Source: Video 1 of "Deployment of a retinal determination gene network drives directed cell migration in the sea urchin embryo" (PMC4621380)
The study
The authors follow the small micromeres, cells born at the vegetal pole of the embryo of the sea urchin Lytechinus variegatus, and ask how they reach the coelomic pouches and which genes control this.

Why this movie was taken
Earlier reports disagreed about small micromere behaviour during gastrulation, so the cells were labelled separately from their neighbours. At the 16-cell stage one micromere from a donor expressing membrane-GFP (green, cell membranes) replaced one micromere at the vegetal pole of a host expressing histone H2b-RFP (red, nuclei). Green therefore marks all descendants of the donor micromere, both small micromeres and large micromere (skeletogenic) cells. No gene is perturbed. Single live, de-ciliated embryo; projections of z-stacks with 3 µm steps, one every 3 min from 12 h post fertilization. The caption says 6 h, but 186 frames at 3 min would be about 9 h, so the end time is uncertain. Frames were rotated and translated afterwards to correct for swimming. No scale bar or printed clock is seen in the first and last frames.

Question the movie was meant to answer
What do the small micromeres do during gastrulation, in shape and in position relative to neighbouring cells?

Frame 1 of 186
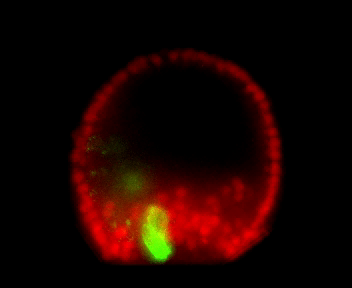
This is a gastrula-stage embryo at or near the start of gut formation: no archenteron tube is resolved yet. H2b-RFP nuclei outline a single-layered epithelium around the blastocoel, and more nuclei crowd in a low mound over the vegetal plate. Most of these are probably plate cells at other depths; some may be host skeletogenic cells that have already ingressed. The flat vegetal side is the edge of the recorded field, so neither the shape of the plate's outer surface nor the very first bending can be judged here.

At the fifth cleavage each micromere normally divides unequally. The large daughter founds skeletogenic cells, which leave the epithelium and build the skeleton. The small daughter divides once more, so the embryo has eight small micromeres, which later join the coelomic pouches and are thought to give rise to the germ line. They normally sit at the centre of the plate and go inward with the archenteron tip, so the question is whether they are carried passively or also move and change shape themselves.

The membrane-GFP descendants of the donor form an elongated group, brightest at its vegetal end and reaching inward. This group probably includes the small micromeres; its dimmer inner end could be small micromeres too, or skeletogenic siblings that have not yet left. The faint patches and bright specks deeper in the blastocoel and along one lateral wall are more likely ingressed skeletogenic siblings. GFP marks both lineages, so position and later behaviour must separate them.

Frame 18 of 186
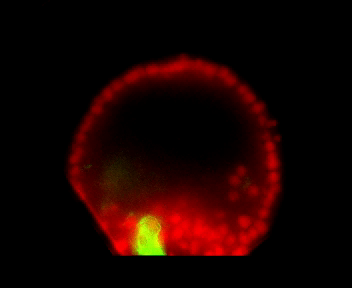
Over about 50 minutes the skeletogenic mesenchyme organizes inside the blastocoel while the main donor group stays in the vegetal region. Host H2b-RFP nuclei beside one lateral wall leave the flank of the plate, move animalward within about half an hour, and settle as a small cluster; a trace of membrane-GFP appears among them near the end. This fits skeletogenic cells gathering at a ventrolateral site, where in other work they fuse and start the skeleton.

On the opposite side, single rounded donor cells come into focus. One lies against the wall, animalward of the blurred GFP patch, and sits closer to that patch about 20 minutes later, so scattered donor skeletogenic cells are probably converging, though different cells passing through focus could look the same. The patch itself shifts toward the wall and dims.

The bright GFP group remains coherent, and a rounded cell outline becomes clearer at its inner end. Overlapping host nuclei there probably lie at another depth. No cell clearly leaves the group and no archenteron tube is visible, so active small micromere movement is not yet shown. The recorded edge increasingly cuts through the group, so its apparent shortening cannot be trusted.

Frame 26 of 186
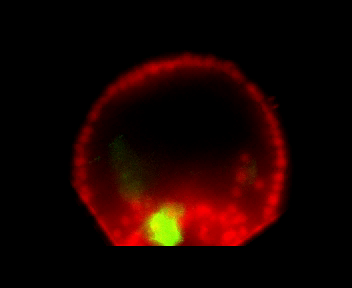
The skeletogenic mesenchyme keeps organizing along the lateral walls, and donor and host cells now appear to share the same sites. Beside one wall, the host H2b-RFP nuclei keep roughly their earlier arrangement while a faint membrane-GFP patch among them becomes larger and clearer. On the opposite side, the diffuse GFP gradually extends into a streak reaching from near the vegetal tissue toward the animal side, and a rounded donor cell outline is briefly clear at its vegetal end. This probably reflects donor skeletogenic cells spreading or aligning. A short GFP thread between the streak and the ectoderm could be one of the filopodia by which such cells crawl in other work, but it is too faint to be sure; fusion is not resolved, and cells entering focus could contribute.

The main GFP group, probably containing the small micromeres, stays coherent but becomes more compact, with a dimmer inner end leaning over the neighbouring host nuclei. A darker space opens between it and those nuclei, perhaps as the plate begins to bend. However, the embryo's tilt also changes and the group's base is still cut off, so neither invagination nor active small micromere movement is established.

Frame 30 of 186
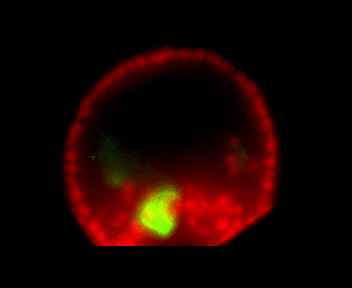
The vegetal plate is beginning to fold: beneath the mound of host nuclei a nucleus-poor arch opens and darkens steadily over these 12 minutes, while the recorded edge stays in place. This is probably the mouth of the archenteron, although tilt could help bring it into view and no tube is resolved.

The donor group, probably including the small micromeres, lies in one side of the fold and changes shape while staying together. Its inner end, dim before, brightens in membrane-GFP and curves over the adjacent host nuclei, giving the group a hooked outline. The inner cells may be protruding, or rearranging as the plate buckles, but a change in tilt or focus could also bring their membranes into view. The group's outer edge now clears the cropped border; the whole embryo has moved the same way, so that alone says nothing about invagination.

The skeletogenic mesenchyme makes small adjustments. Host nuclei around the GFP patch near one lateral wall draw closer together, and the opposite donor streak becomes brightest at its vegetal end. Both fit local clustering, though depth changes remain possible.

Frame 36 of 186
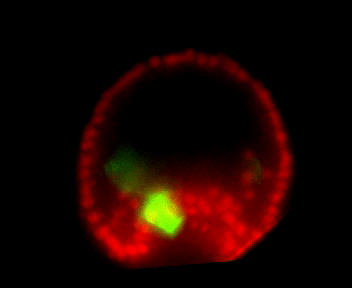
The inward fold of the vegetal plate deepens into an early archenteron, with the donor group, probably including the small micromeres, in its inner wall. As more of the vegetal side comes into view, host nuclei on one flank turn inward from the outer wall toward the GFP group. On the other flank they arch up from the wall, so the nucleus-poor space beneath the group is probably the opening cavity. The nuclei crowded over it are therefore mostly the infolding plate itself.

Within about 9 minutes the GFP group loses its hook, its inner notch fills, and it then stays a compact block. Its cells may be repacking as the plate bends, though changing tilt could contribute. None leaves.

The donor skeletogenic streak shortens into a broader, brighter patch, consistent with clustering or a change in depth. The opposite cluster is largely stable.

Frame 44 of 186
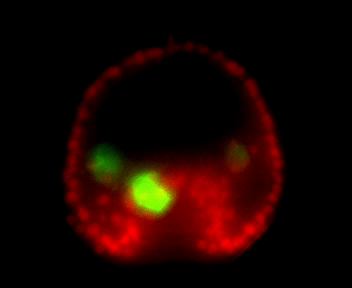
The archenteron is now unmistakable, and it is carrying the donor group inward. Host nuclei on both flanks turn in at rounded blastopore lips and rise as two walls around a nucleus-poor space, supporting the earlier reading of this space as the lumen. Over 24 minutes the membrane-GFP group moves away from the lips and closer to the animal pole, so whole-embryo drift alone cannot explain the shift, although tilt may add to it.

The group sits at the inner end, toward one side. One donor micromere should supply only two of the eight small micromeres, so an off-centre patch is expected. It briefly tapers toward the nearby donor skeletogenic cells, then rounds up. This could be a short-lived protrusion, but overlapping cells could look the same. The group's net advance so far needs only passive carriage by the bending wall.

Those skeletogenic cells round into a compact patch, now separated from the group. Opposite, donor GFP fills in among tightly gathered host nuclei. Both fit maturing ventrolateral clusters.

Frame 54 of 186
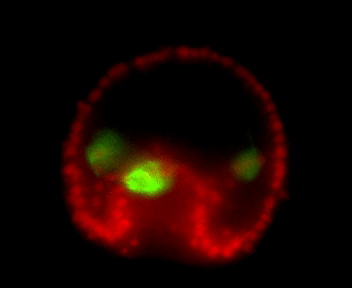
The archenteron is becoming a better-defined tube, with the donor group, probably including the small micromeres, still lodged in its inner end. Over 30 minutes the host nuclei flanking the lumen resolve into steeper walls that meet in an arch beside and beyond the group. This suggests wall cells repacking as the tube lengthens, though cell exchange is not resolved. Measured from the blastopore, the group advances through the whole interval, by about 7% of the embryo's height in all; the larger apparent jump in the last 6 minutes is partly the embryo drifting and tilting. Carriage by the wall is enough to explain it, so active movement is still not shown.

The group itself gradually changes from a compact block to a bright, flattened lumen-side part with a dimmer cap toward the blastocoel. The membrane-GFP now outlines a darker cell interior. Its cells may be spreading along the roof, with basal ends or out-of-focus siblings forming the cap, but a new viewing angle could contribute. No cell leaves.

The neighbouring skeletogenic patch briefly extends animalward, then rounds up around apparent host nuclei, while donor GFP strengthens in the opposite cluster. Both sites thus seem to mix donor and host cells.

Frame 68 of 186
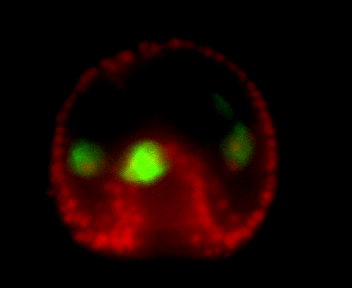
The donor group, probably including the small micromeres, changes shape repeatedly while the archenteron advances slowly, suggesting shape change beyond simple carriage. Over about 10 minutes mid-interval, one side of the group draws into a membrane-GFP point over the top of the archenteron wall, toward the nearby skeletogenic cluster. It then shortens within 9 minutes to a dim corner. This second, clearer taper strengthens the case for transient protrusion, though a cell turning into view remains possible. The group also grows taller, and bright membrane fills the former dim cap, so its cells may be repacking or elongating toward the blastocoel. None leaves.

The tip slows to about half its previous rate but never stops, covering about 6% of the embryo's height in 42 minutes. Some sea urchin species show a true lag between two steps of archenteron elongation and others elongate continuously (PMC5155528); this embryo shows at most a slowdown, and tilt limits even that. The nearby skeletogenic cluster becomes compact and separates further from the group. The opposite cluster lengthens animalward, with a faint donor-derived patch beyond it, perhaps skeletogenic cells beginning a chain toward the animal pole.

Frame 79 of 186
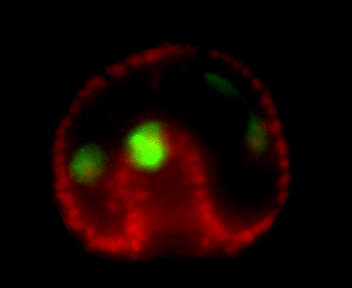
The archenteron lengthens again, carrying the donor group, probably including the small micromeres, farther from the blastopore lips and well animalward of the neighbouring skeletogenic cluster. Host nuclei in the opposite wall spread into a longer, more distinct file while the lumen barely narrows, so cell rearrangement is not shown. The embryo also turns, shifting its animal nuclei sideways, so the speed of extension is uncertain.

Within about 12 minutes the group withdraws its dim corner beside the wall and rounds up. Later, its membrane-GFP separates into a bright oblique band with a small lobe on the blastocoel side and a dimmer animal-facing part. Repeated reshaping without any cell leaving fits motile cells held in the tip, though overlap and turning could mimic it.

The opposite donor skeletogenic cells briefly form a continuous strand linking their cluster to the animalward patch. It then thins to a faint bridge, strengthening the chain interpretation. The other cluster stays compact.

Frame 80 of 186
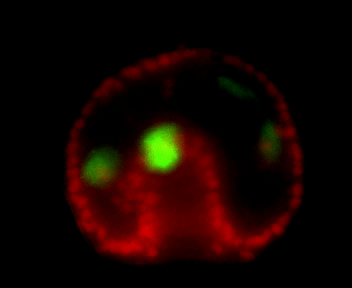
Little changes in these 3 minutes: the archenteron neither clearly lengthens nor narrows, and the donor group, probably including the small micromeres, keeps its place at the tip relative to the blastopore lips and the neighbouring skeletogenic cluster. The apparent displacement is shared by the whole embryo, which drifts and turns slightly, so it is not migration.

Within the group, the membrane-GFP lobe on the blastocoel side blends back into the main mass, while the dimmer animal-facing part persists. The cells may be making small, quickly reversed shape changes, but a slight turn that overlaps their membranes would look the same. No cell leaves.

Between the opposite skeletogenic cluster and its animalward patch, the faint donor bridge is no longer detectable, although both ends remain in place. A thin process may have retracted or simply left focus, so the chain interpretation stays open. The other cluster remains compact, still overlapping host nuclear signal.

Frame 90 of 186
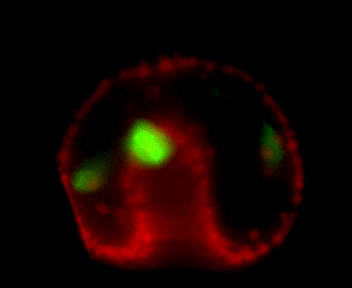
The donor group, probably including the small micromeres, makes its clearest protrusion-like excursion yet. Its animal-facing part draws out into a thin, dim membrane-GFP process that arches over the host nuclei of the archenteron roof, away from the nearby skeletogenic cluster. It lasts about 9 minutes and is gone by about 15 minutes into the interval. The main mass stays put, which favours a real cell extension, though turning could have exposed an overlapping cell. Afterward the group is a compact, oblique oval. No cell leaves.

The archenteron meanwhile keeps extending: after a standstill while the process is out, the tip gains about 6% of the embryo's height in the last 20 minutes, without clear narrowing of the lumen. Beyond the tip, a short file of dim host nuclei reaches down from the animal ectoderm and then blurs into a haze over the roof. These may be host mesenchyme cells, or ectoderm at another depth brought in by the turn.

In the skeletogenic mesenchyme, a hair-thin donor link between the opposite cluster and its animalward patch briefly reappears, suggesting the earlier bridge had left focus. The patch then fades almost completely, probably by changing depth. The nearer cluster trails a dim tail toward the animal side. Isolated host nuclei near the vegetal wall may be mesenchyme cells, but their identity is unmarked.

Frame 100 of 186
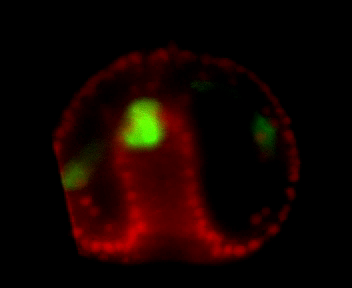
The donor group, probably including the small micromeres, elongates along the archenteron axis and appears to split into lobes at the tip. From about midway through these 30 minutes, a dimmer membrane-GFP part rises from the bright lumen-side mass, narrows and then brightens as a blunt animal-facing lobe. A notch opens on the flank facing the nearer skeletogenic cluster, leaving a small foot beside the wall. Unlike the earlier thin process, this extension lasts about 15 minutes without retracting. Cells may be stacking or extending basal ends into the blastocoel, though turning could separate overlapping cells. None leaves.

The archenteron also advances modestly, by about 5% of the embryo's height: the group's lumen-side edge moves farther from the blastopore and the gap to the animal ectoderm shrinks. Its upper walls straighten and draw slightly closer, which suggests convergent extension, but tilt could contribute. Dim host signal now fills much of the gap between tip and ectoderm, either mesenchyme at the tip or ectoderm at another depth.

The nearer skeletogenic cluster keeps its level but is now cut by the recorded edge. The opposite one comes to lie somewhat further animalward, which could be crawling but also fits the embryo tilting. The donor patch near the animal ectoderm flickers and returns as a short streak, supporting depth changes rather than cell loss.

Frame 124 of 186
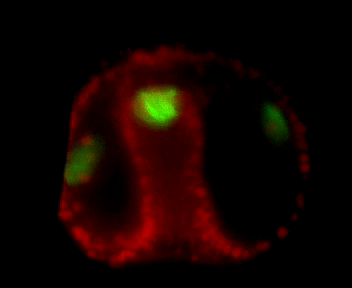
The archenteron lengthens and slims, carrying the donor group, probably including the small micromeres, closer to the animal ectoderm. The group's distance from the blastopore rises fairly steadily, by about 10% of the embryo's height, while its gap to the ectoderm shrinks mainly in the first half hour. The walls draw together around the middle of the lumen and the blastopore narrows, strengthening the case for convergent extension, although the embryo is also turning.

The tall, two-lobed group does not split. Its animal-facing lobe first leans toward the nearer skeletogenic cluster, then rejoins the main mass within about 24 minutes. A small point comes and goes on the opposite flank. In the last 25 minutes a straight, bright membrane-GFP seam forms obliquely across the group, probably where neighbouring donor cells meet edge-on, so the group is several cells in close contact. It ends shorter, squarer and more central in the tip, with a corner pointing animalward. The cells are probably repacking, with short-lived protrusions, but remain in the tip; a changed view could contribute.

The nearer skeletogenic cluster's dim tail fades for about 10 minutes and returns in the same place, then brightens until tail and cluster form one long body among host nuclei. Cells moving in depth would explain this better than growth, and the recorded edge cuts the outer side. The opposite cluster becomes a smoother oval. The donor patch near the animal ectoderm fades, perhaps by leaving focus.

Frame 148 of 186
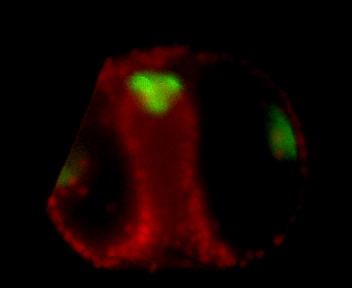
The donor group, probably including the small micromeres, now spreads sideways across the archenteron tip instead of only advancing with it. It first rounds up, then a blunt point leans animalward and to one side at about 24 minutes. By about 36 minutes membrane-GFP extends from both flanks of its animal-facing edge. These arms broaden over the host walls and persist for the rest of the interval, longer than any earlier excursion. A narrower stem still faces the lumen, and a shallow notch finally divides the edge into two lobes. This is strong evidence for sustained active shape change, though turning could exaggerate it. It may prepare the move toward left and right coelomic pouches, but no cell separates and no pouches are resolved.

The tip nears the animal ectoderm, though part of the group's retreat from the blastopore is reshaping. The host walls straighten, consistent with late archenteron extension.

The nearer skeletogenic cluster's shrinkage is unreliable because the recorded edge cuts it; the opposite cluster lengthens along the ectoderm, with host nuclei still among its cells.

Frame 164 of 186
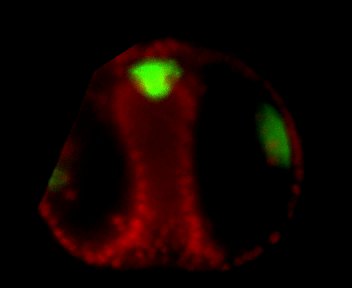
The donor group, probably including the small micromeres, keeps reshaping at the archenteron tip but does not divide into left and right sets. Within about 9 minutes the notch in its animal-facing edge fills, so it was not the start of separation. A straight, bright membrane-GFP seam, like the one seen before the arms spread, then runs from that edge toward the lumen-side stem for about 15 minutes, probably where neighbouring donor cells meet edge-on. One flank sharpens to a point and then blunts. The opposite arm curves over a recess containing host nuclear signal, making a hook by 39 minutes, then shortens. The group's total GFP rises by about a fifth, so compaction alone does not explain its brightening; a shift in depth or continuing GFP supply could.

Its lumen-side end holds still for about 24 minutes, then moves about 4% of the embryo's height farther from the blastopore, while the gap to the animal ectoderm narrows slightly. The archenteron keeps its width and flares toward the tip, so this advance need not be convergent extension, and no pouches are resolved.

The fully visible skeletogenic cluster briefly sharpens animalward, then becomes a smooth, elongated oval. It also grows larger and brighter in GFP while host nuclei do not brighten overall, so more donor cells may be entering view or joining it.

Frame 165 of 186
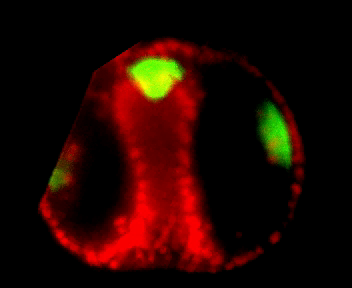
The system barely changes in these 3 minutes. H2b-RFP brightens at once in ectoderm, archenteron and mesenchyme, and membrane-GFP brightens in the donor skeletogenic cells too. A change in exposure or display is far more likely than simultaneous reporter synthesis, so intensities cannot be compared across this step.

The donor group, probably including the small micromeres, stays a broad-topped wedge at the archenteron tip, with its stem toward the lumen and no detectable advance. Its recess looks shallower and mixed GFP and RFP signal appears along the lumen-facing flanks, but this is best explained by brighter host tissue overlapping in the projection, not by donor cells gaining H2b-RFP or sealing the recess.

The brighter signal shows dim host material more clearly: tissue extending from the tip's flank toward the ectoderm, perhaps mesenchyme, and a lone nucleus near the vegetal wall. The archenteron walls and both skeletogenic clusters keep their positions.

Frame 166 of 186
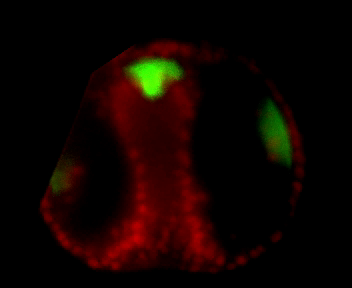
The archenteron and its donor group, probably including the small micromeres, show no definite change in these 3 minutes. H2b-RFP dims throughout the host tissue, and membrane-GFP dims in the donor skeletogenic cells. Such a prompt, embryo-wide reversal cannot be reporter turnover, and it supports the earlier reading that the preceding brightening came from exposure or display.

With less overlapping host signal, the donor group again shows two animal-facing arms and a narrow stem toward the lumen, with a recess beneath one arm. The recess was therefore probably masked rather than sealed and reopened. The group stays at the tip without detectable advance or left-right separation.

Small host bumps on the blastocoel side of the archenteron fade near one blastopore lip, while another appears on the opposite wall. Mesenchyme cells or wall nuclei changing depth could explain this, but one time step cannot show migration. In the cropped skeletogenic cluster, host nuclei also appear rearranged, while the opposite cluster holds its shape and position.

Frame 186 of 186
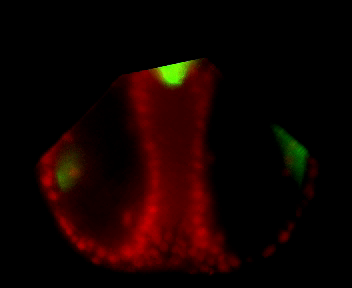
The donor group, probably including the small micromeres, pulls in its side arms while still at the archenteron tip. The arm facing the fully visible skeletogenic cluster tapers to a point by about 9 minutes, then shortens, and by about 36 minutes it is gone, leaving a compact wedge with a corner on the opposite flank. Over the next quarter hour a faint, knobbly membrane-GFP fringe shows on the same side, which may be small new processes or donor membrane at another depth, so protrusive activity has not clearly ended. The main mass stays in place, which favours retraction, although turning could hide an arm. The recorded edge cuts into the group from about 40 minutes, so its final shrinkage is not biological. No left-right separation appears while the group is fully visible, so entry into the pouches remains unseen.

The group's lumen-side end moves farther from the blastopore, by about 6% of the embryo's height before the edge reaches the group, as the upper walls lose their flare and become nearly parallel. This suggests that elongation continues, with tilt possibly contributing.

The previously cropped skeletogenic cluster returns as an oval beside a host nucleus, confirming that its earlier shrinkage was an edge effect. The opposite cluster's triangular end is now likewise cut.

Overall, the movie supports repeated small micromere shape changes during carriage inward, but does not show directed migration.

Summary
Sea urchin micromeres found two lineages with different routes: skeletogenic cells enter the blastocoel, while small micromeres ride inward with the gut. Times below assume 3 min per frame, although the caption's duration disagrees.

At 12 h, the membrane-GFP donor group, probably including small micromeres, lies at the vegetal pole. A nucleus-poor arch opens beneath the plate by about 13.5 h (frames 26–30), and by 14.2 h (frame 44) host nuclei form clear archenteron walls with the group in the inner end. The group then moves away from the blastopore almost continuously, by roughly a tenth of the embryo's height per hour. It slows to about half its previous rate before 15.4 h (frames 54–68) and makes a short burst after it (frames 73–77). The mid-tube walls draw together by about a third between frames 68 and 124, which fits elongation by cell rearrangement. The group nears the animal ectoderm by 19.4 h (frame 148). It repeatedly extends and withdraws parts, spreads two broad arms at the tip, then compacts before the recorded edge cuts it from about 21 h (frame 180).

Meanwhile, donor skeletogenic cells join host nuclei in clusters on both sides, where skeleton normally begins. One cluster stays near mid-height; the other comes to lie further animalward, partly because the embryo tilts, and grows larger and brighter late on.

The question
The movie answers this partly. Shape is the stronger half: the donor group draws out and withdraws short extensions (frames 54–68 and 80–90), elongates (90–100), shows a membrane seam between apparent neighbouring cells (116–124 and 151–156), spreads arms (124–148) and loses them (166–186). Several changes occur while the main mass stays put, so the cells are probably motile rather than simply deformed, although turning and overlapping depths could mimic some of them.

In position, the group stays at the archenteron tip beside host cells, and carriage can explain its net advance (36–180). It may become more central by frame 124. No cell leaves, and neither directed migration nor entry into coelomic pouches is seen. In normal development a coelomic pouch of small micromeres and neighbouring mesoderm forms at the archenteron tip and later separates into left and right (PMC3467216), so the movie probably ends before that step. GFP alone cannot prove small micromere identity.

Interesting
1. Donor skeletogenic cells reach both lateral clusters, appearing in the far one only from about 12.8 h (frame 16), while the presumed small micromeres stay together. One micromere's descendants may therefore not be committed to a side. Confidence is high for GFP on both sides, moderate for free allocation. Photoconverting single large micromeres and tracking their daughters would test it.

2. The tip group spans several host nuclear spacings, seemingly large for the two small micromeres expected from one donor micromere. It could contain retained siblings or extra divisions, or be enlarged by spreading and bright signal. Confidence is low. Donor nuclear labelling with Vasa or Nanos staining would count and identify its cells.

3. The group spreads its widest arms near the animal ectoderm, then compacts (frames 124–186). Ectodermal contact or cues might regulate protrusion, or the cells might be switching behaviour before sorting into pouches. Confidence is moderate for the shape change, low for the cause. Faster, finer imaging with membrane and actin labels, combined with blocking tip contact or removing animal ectoderm, could separate these.

